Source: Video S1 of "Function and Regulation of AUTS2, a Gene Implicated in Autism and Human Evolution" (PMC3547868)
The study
The authors inject morpholinos (antisense oligonucleotides that block translation or splicing) into one-cell zebrafish embryos to knock down auts2 and examine development, neurons and movement. They also test human DNA sequences from the AUTS2 locus for enhancer activity in zebrafish and mice.

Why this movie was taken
It is the control recording for a touch test. The fish were injected with a control morpholino that differs by 5 base pairs from the auts2 translation-blocking morpholino, and were filmed at 48 hours post fertilization (hpf). A companion movie, Video S2, shows fish injected with the auts2 splice-blocking morpholino. A group of whole fish lies in a dish and is gently prodded with a pipette tip, the transparent tube entering from the bottom of the view. It is a single panel in transmitted light, with no fluorescent marker or stain described for it. The fish strain is not stated for this movie. No clock or scale bar is visible in the frames supplied, and the frame interval and scale are not given.

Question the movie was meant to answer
Do control-injected fish at 48 hpf move when prodded with a pipette tip, and if so, how?

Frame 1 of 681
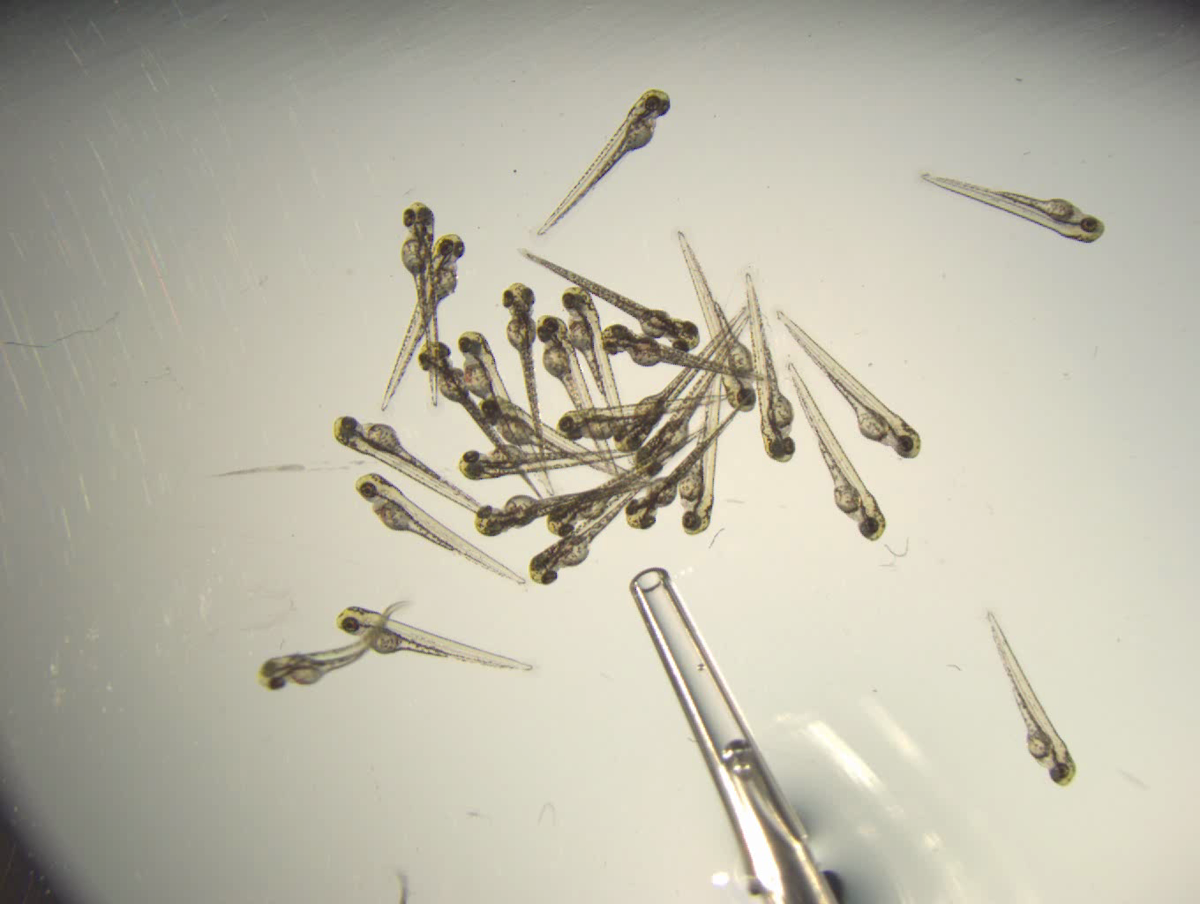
These zebrafish, about two days old, carry a complete touch-to-swim circuit, and nearly all of them are now at rest. In zebrafish generally, trigeminal neurons sense touch on the head and Rohon-Beard neurons sense it on the trunk and tail. They excite hindbrain reticulospinal cells, including the Mauthner neurons, and spinal interneurons. Motor neurons then contract the muscle of one flank while commissural inhibition silences the other, bending the body away before alternating tail beats drive it forward. By 48 hpf a touch normally evokes a brief burst of swimming rather than only coiling.

The prodding tests this whole chain, from skin to muscle, in fish given the mismatch morpholino, so it shows what injection alone leaves intact. Their bodies look well formed, with pigmented eyes, melanophores along straight trunks and tails, and yolk still feeding them. Most lie in a loose cluster, many on their sides, as is common before the swim bladder inflates, and their sharp outlines indicate still muscle. The pipette tip sits just short of the cluster, touching no fish. Two fish are already active: one at the cluster's outskirts has its tail bent and motion-blurred across a neighbour, and another shows only a curved, blurred tail tip at the edge of view. These are probably spontaneous movements or reactions to an earlier disturbance, since the tip is far from both.

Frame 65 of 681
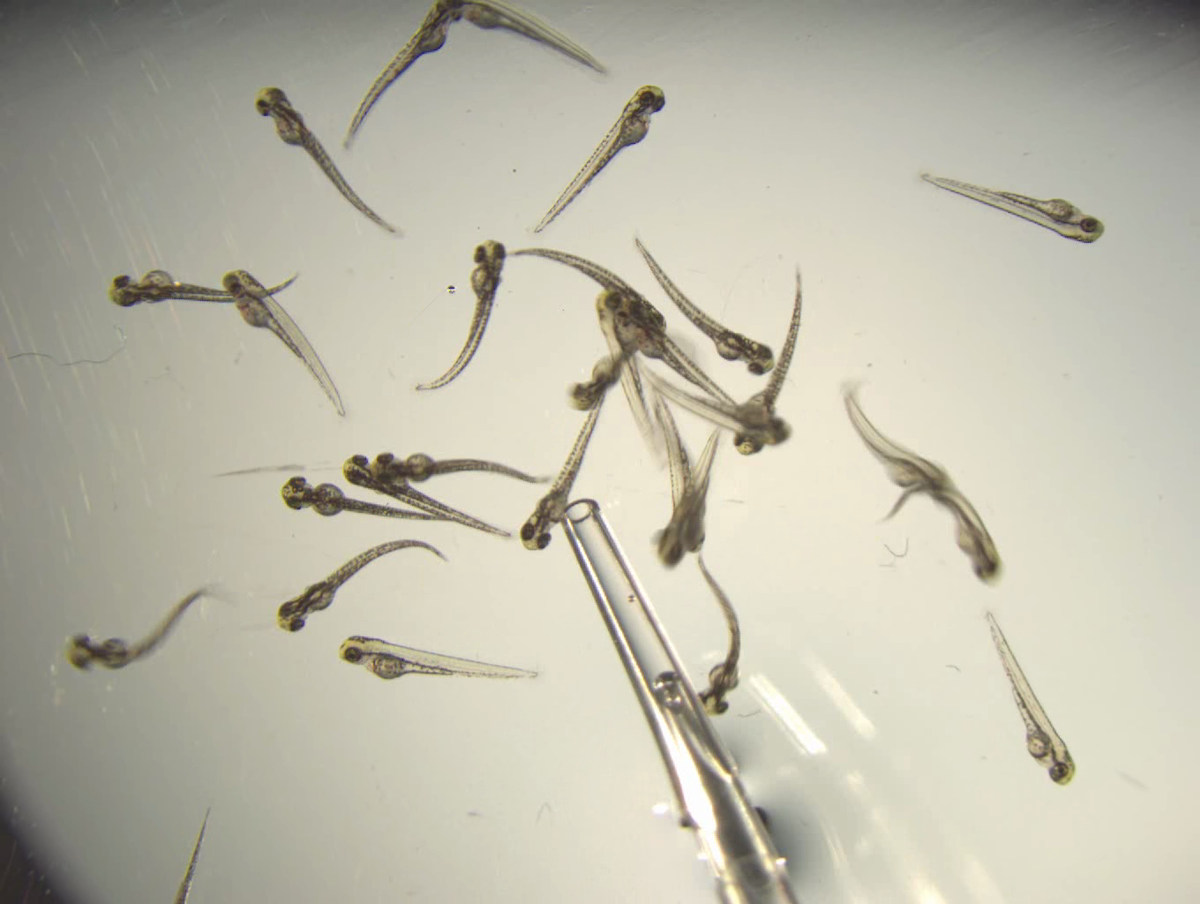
The prodded fish convert touch into escape swimming, and the response spreads through the cluster in steps. The tip reaches the nearest fish and overlaps it for a while without visible effect, so the early contact was probably too light to trigger escape, or the tip lay above the fish. That fish then blurs at head and tail while its neighbours stay still. In the next image the half of the cluster around and behind that fish is thrashing, whereas the roughly ten fish on the other side still lie straight in their places; one image later that side has broken up too, with fish heading in many directions. Some show C-shaped bends and others S-shaped bodies, the latter fitting contraction waves that alternate between the flanks and travel tailward.

Most of these fish were never touched by the tip, so fleeing neighbours probably struck them, or their wakes did. The stepwise spread fits such a relay, and with the isolated fish barely moving it argues against a vibration shaking the whole dish. The fish already active at the outskirts swam to the edge of view, where its tail then stayed nearly still: a bout that propels the body and ends, rather than simple coiling.

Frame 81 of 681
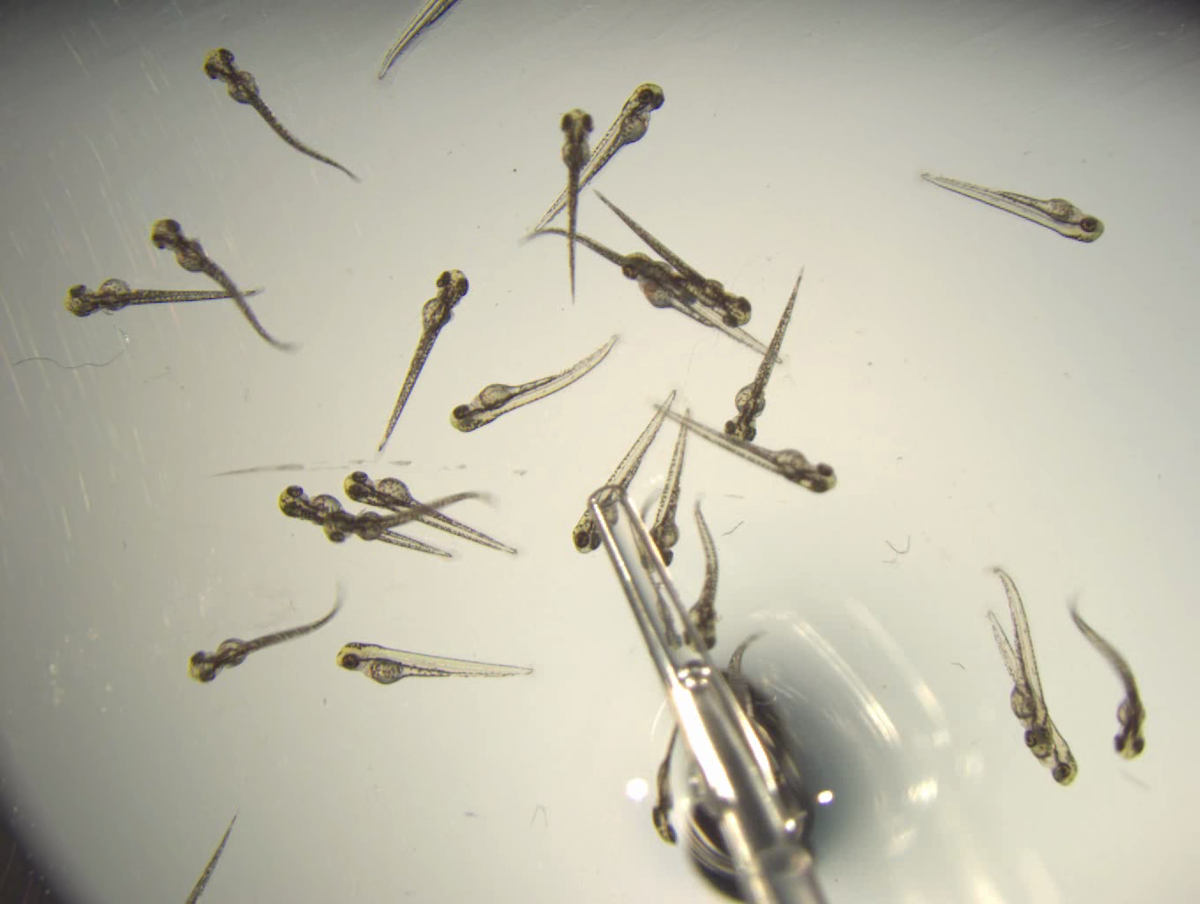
The escape bouts are winding down: many fish in the former cluster have stopped, while others are still carrying the dispersal outward. Near the tip, several bodies that were blurred are now straight and sharp, so their flank muscles have probably fallen quiet. Between the tip and the small group, one fish lies on its side but has not stopped: its tail is more curved than before and it creeps headfirst by a little over a tenth of a body length. In zebrafish larvae, a brief sensory volley starts a spinal swimming rhythm that soon ends by itself, and such a limit would explain the stops. At the outskirts, fish still advance headfirst with curved tails, and at least two have left the view. The repeated images in this recording prevent timing of tail beats.

Contact does not always trigger escape. Two fleeing fish swam up to the resting fish at the edge of the group and one now overlaps it, yet it has not moved. A fish lying under the tip also stays straight, perhaps because the tip is above it, the touch is too weak, or it has just swum. The other isolated fish remain still, again arguing against a dish-wide stimulus.

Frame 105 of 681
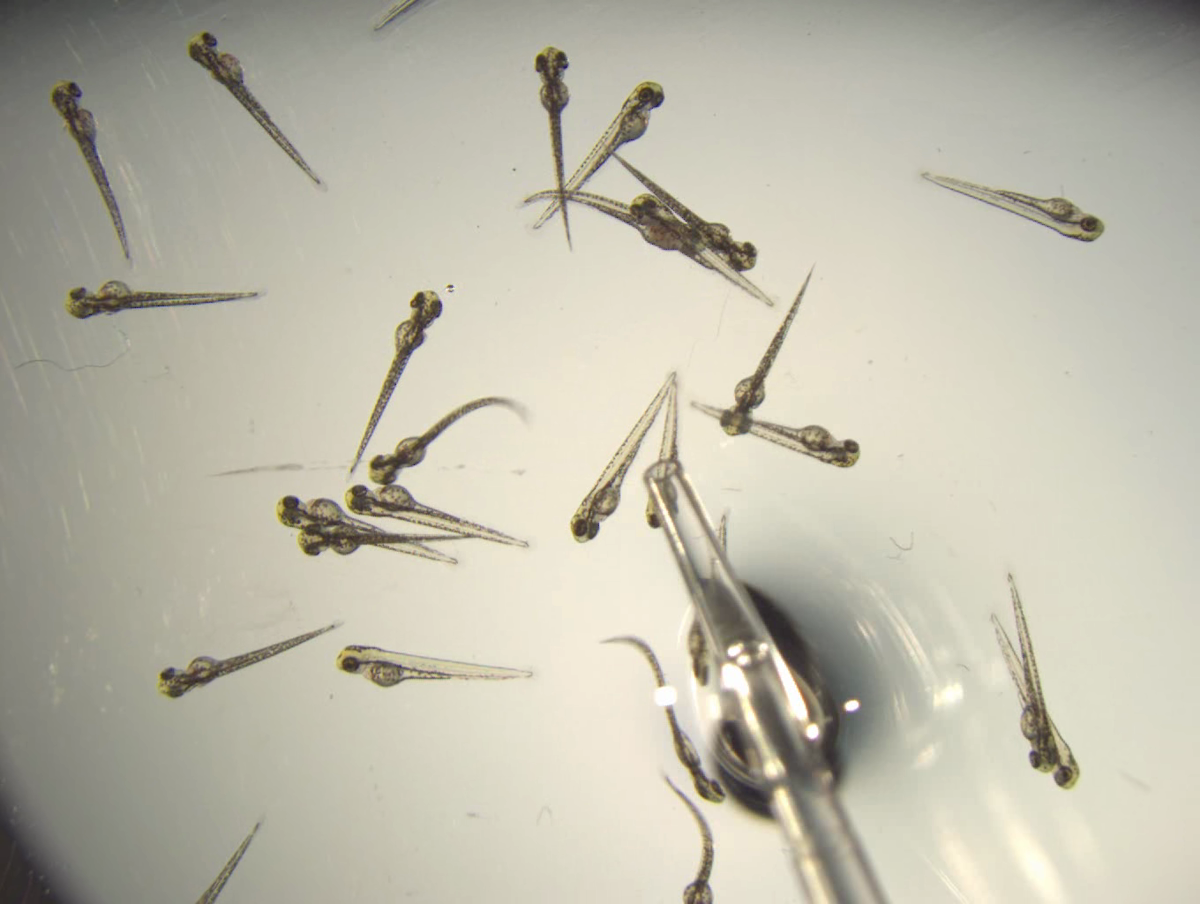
Most of the escape bouts have now ended, but the fish stop one by one, as expected if each fish's spinal rhythm runs down on its own rather than on a shared signal. The swimmer at the far side of the dispersal advances with its tail bent, then straightens and rests. Several others, including one in the remaining small group, also lose their curvature. The fish that had overlapped the resting one is straight too, while its companion swims on out of view.

A few circuits remain active. Two curved fish travel headfirst beside the pipette, and another moves toward the small group with a strongly bent, blurred tail. This last fish lay on its side earlier and now shows its back, so swimming probably helped right it.

The pair at the tip stays straight as the tube moves across them. One shifts tail-first, opposite to swimming, so it was probably pushed passively and contact still evoked no visible contraction. Having recently swum could make a fish less responsive, but weak contact explains this equally well.

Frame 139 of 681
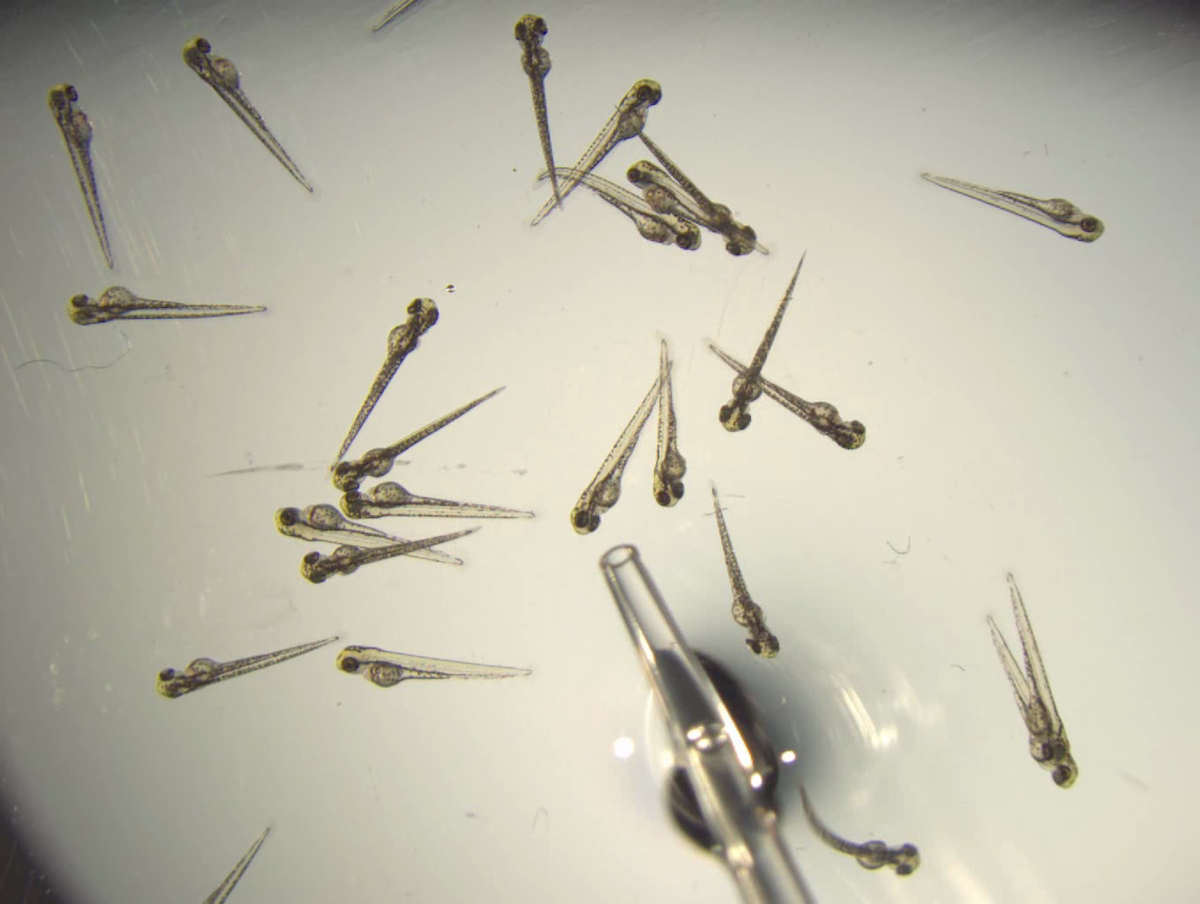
Escape activity has now nearly died out across the group, and the last clear swimmer in view shows how persistence differs between fish. This one passes beneath the pipette, advances headfirst about a body length and turns as it goes, with its tail still curved, so its spinal circuit is probably still driving the flanks unequally. Its companion swims out of view. The fish that had joined the small group straightens its bent, blurred tail to a sharp outline and rests against a neighbour, another bout ending without visible outside cause.

The fish at the tip and the one under the tube are now uncovered as the pipette withdraws, and both stay straight. Sliding contact therefore evoked no visible contraction, though the tube may have lain above them. Several resting fish shift or pivot slightly without bending, so water movement or neighbours probably carry them passively. Their stillness cannot yet be assigned to habituation, post-swim inhibition or weak touch; a firm new prod would test whether they can still respond.

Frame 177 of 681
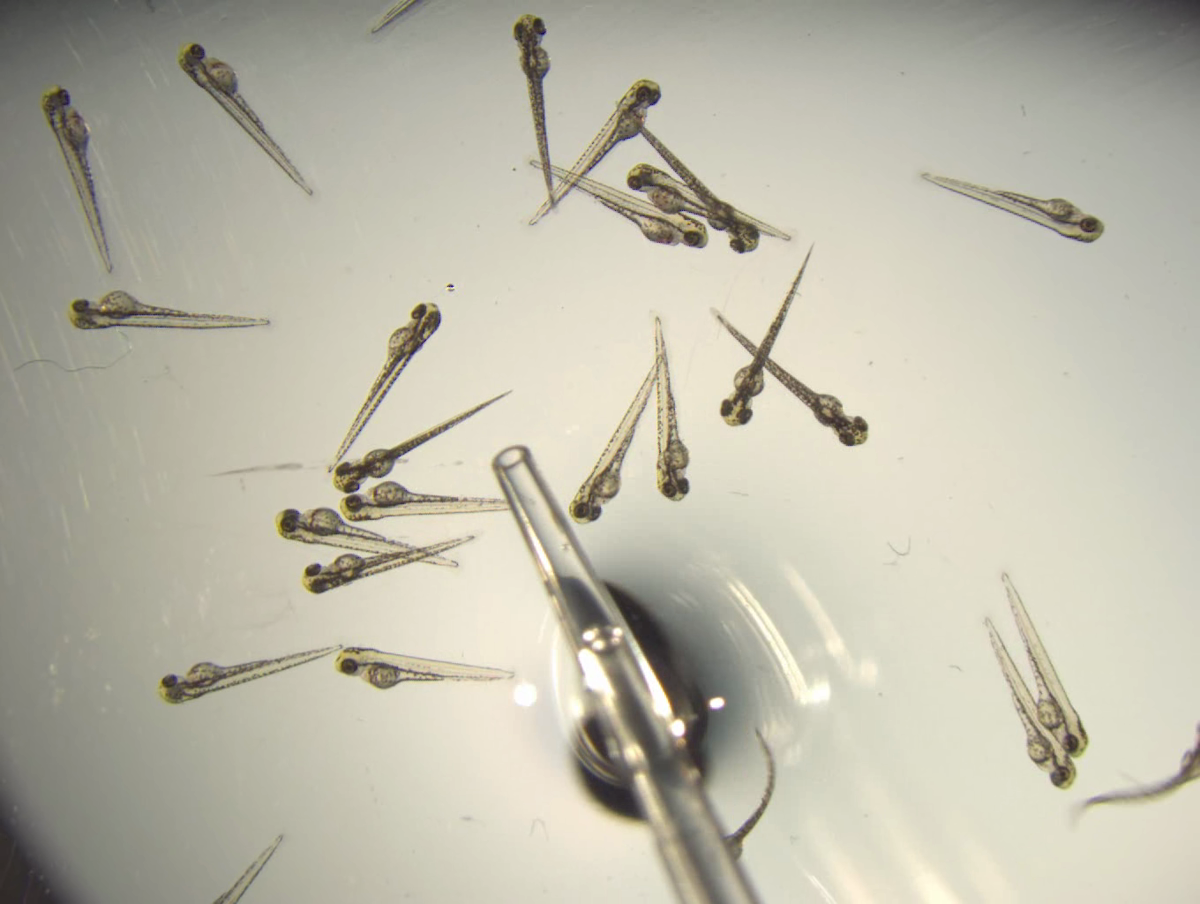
A resting fish beside the pipette starts a new swimming bout, so its stillness was not exhaustion or paralysis. It is probably the fish the tube had just uncovered. It lies straight, then its tail bends and blurs before the body advances. It swims headfirst more than a body length and passes beneath the tube, where its tail bends toward the opposite flank. The tube is visibly clear of it at the start, so direct touch is unlikely; water stirred by the pipette, a visual cue or spontaneous activity could all have triggered it.

The persistent swimmer also reverses its tail curvature as it leaves the view, supporting alternating drive to the two flanks rather than a fixed one-sided contraction.

Meanwhile, the tube edge overlaps the head of one fish in the nearby pair and the tip reaches a tail in the neighbouring group, yet both stay straight. Other fish remain still, so whatever started this bout did not recruit the group, unlike the first dispersal.

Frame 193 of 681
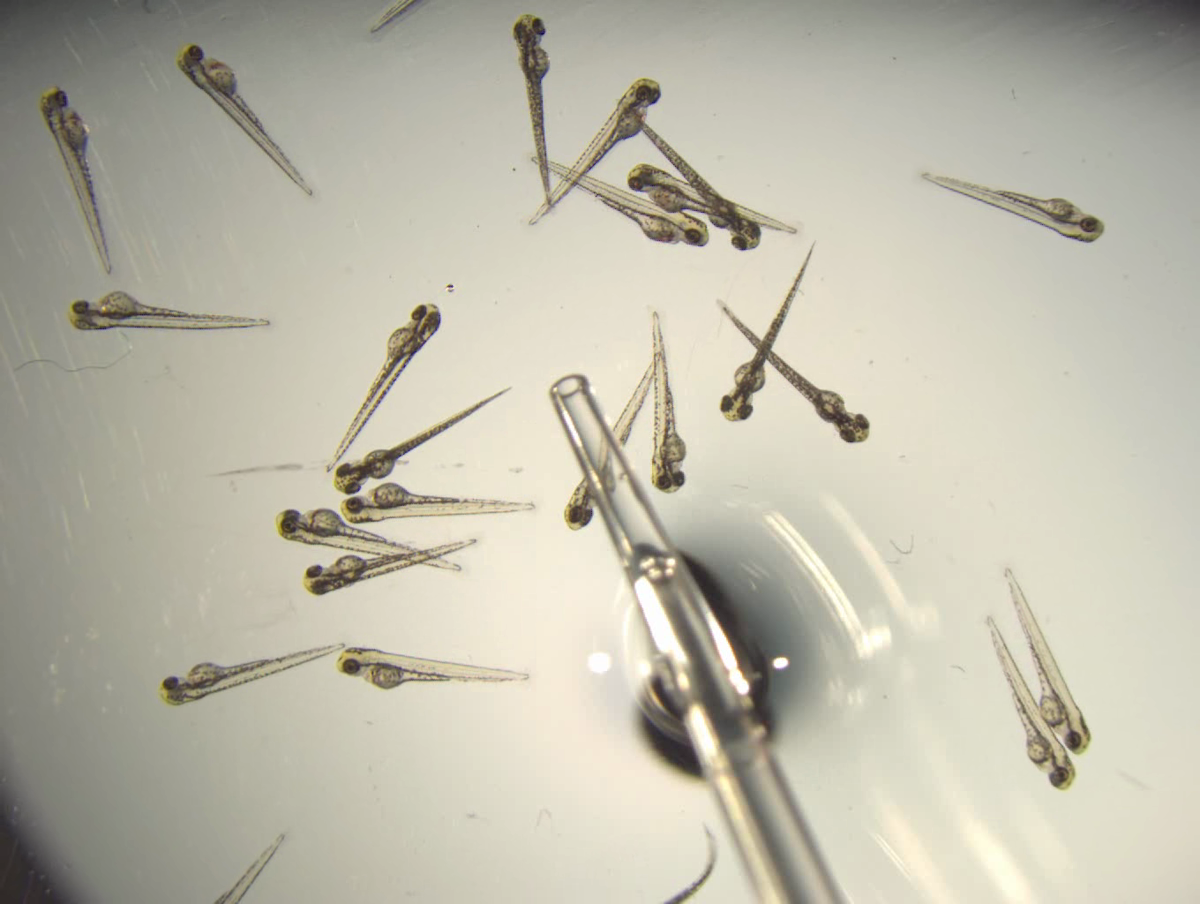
The swimming bout that began beside the pipette persists and carries this fish away, while the tube fails to recruit another escape. The swimmer moves headfirst from beneath the tube to the edge of view. Its tail swings out to one side and is then curved along its path, so its spinal circuit is probably still driving the flanks by turns. The persistent swimmer at the far side has also left the view.

The tube meanwhile sweeps across one fish of the nearby pair, first over its head and then its trunk, where trigeminal and Rohon-Beard endings would normally sense touch. The fish stays straight and shifts only slightly, as does its uncovered partner, which suggests passive drift. Its body shows through the clear tube, so the tube lies above it and may never have pressed the skin. Weak or absent contact thus explains the silence at least as well as habituation. Elsewhere, the fish remain at rest.

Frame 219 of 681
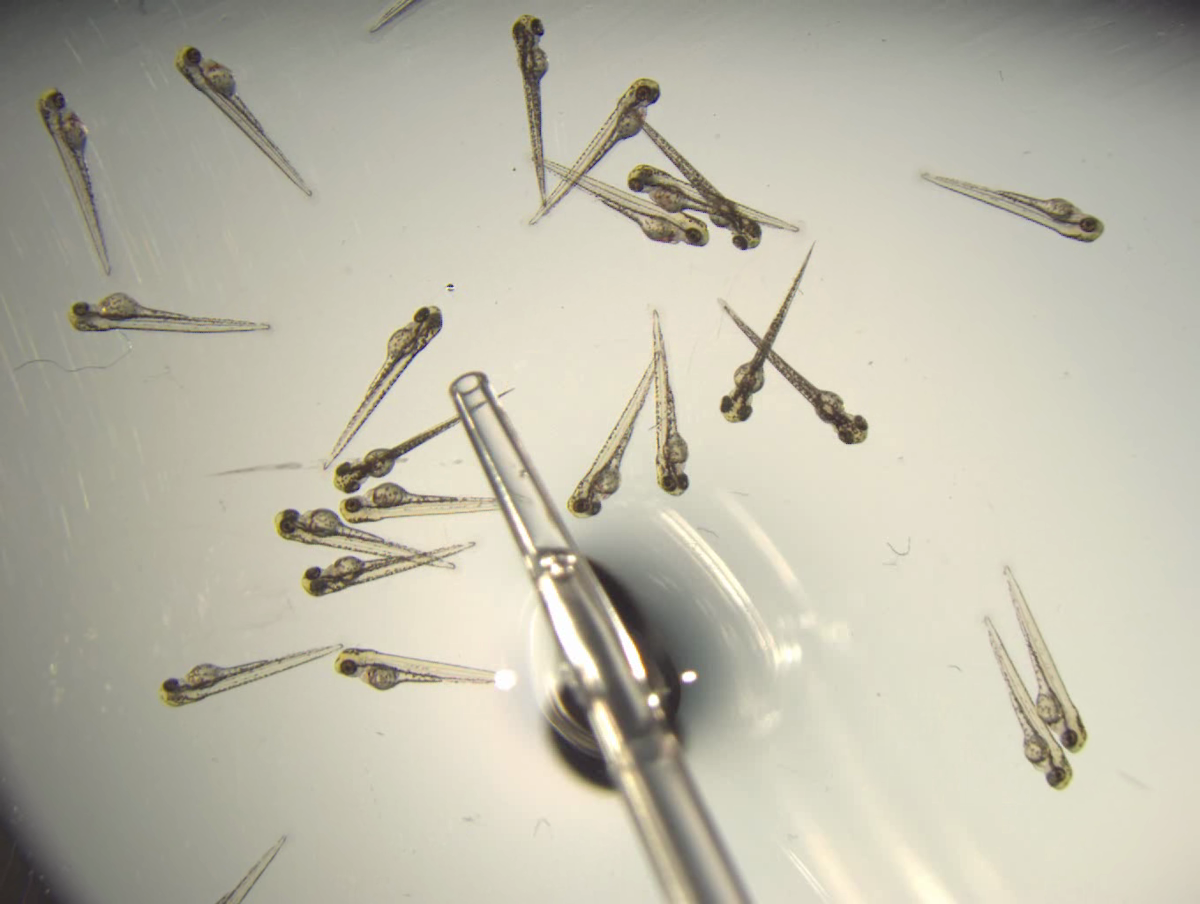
The fish in view are now all at rest, and the tube's move to a new group has not yet recruited an escape circuit. The last swimmer slips fully out of view with its tail still curved, so this movie cannot show when its bout ends.

The tube moves on to overlap the partner's head as well, where trigeminal endings lie, then sweeps back across the first fish's head and off the pair. Both fish stay straight and keep nearly the same places, so neither this second head overlap nor release from the tube evokes visible movement. The tube now crosses the tail of one fish in the neighbouring group and reaches the tail end of another, where Rohon-Beard endings would normally sense pressure. Both tails stay straight and sharp. The first tail reappears undeflected on the far side of the tube, which fits a tube passing above the skin rather than pressing it. This remains a weak test of touch sensitivity: too little contact is probably the simplest explanation, though a raised threshold after recent swimming is still possible.

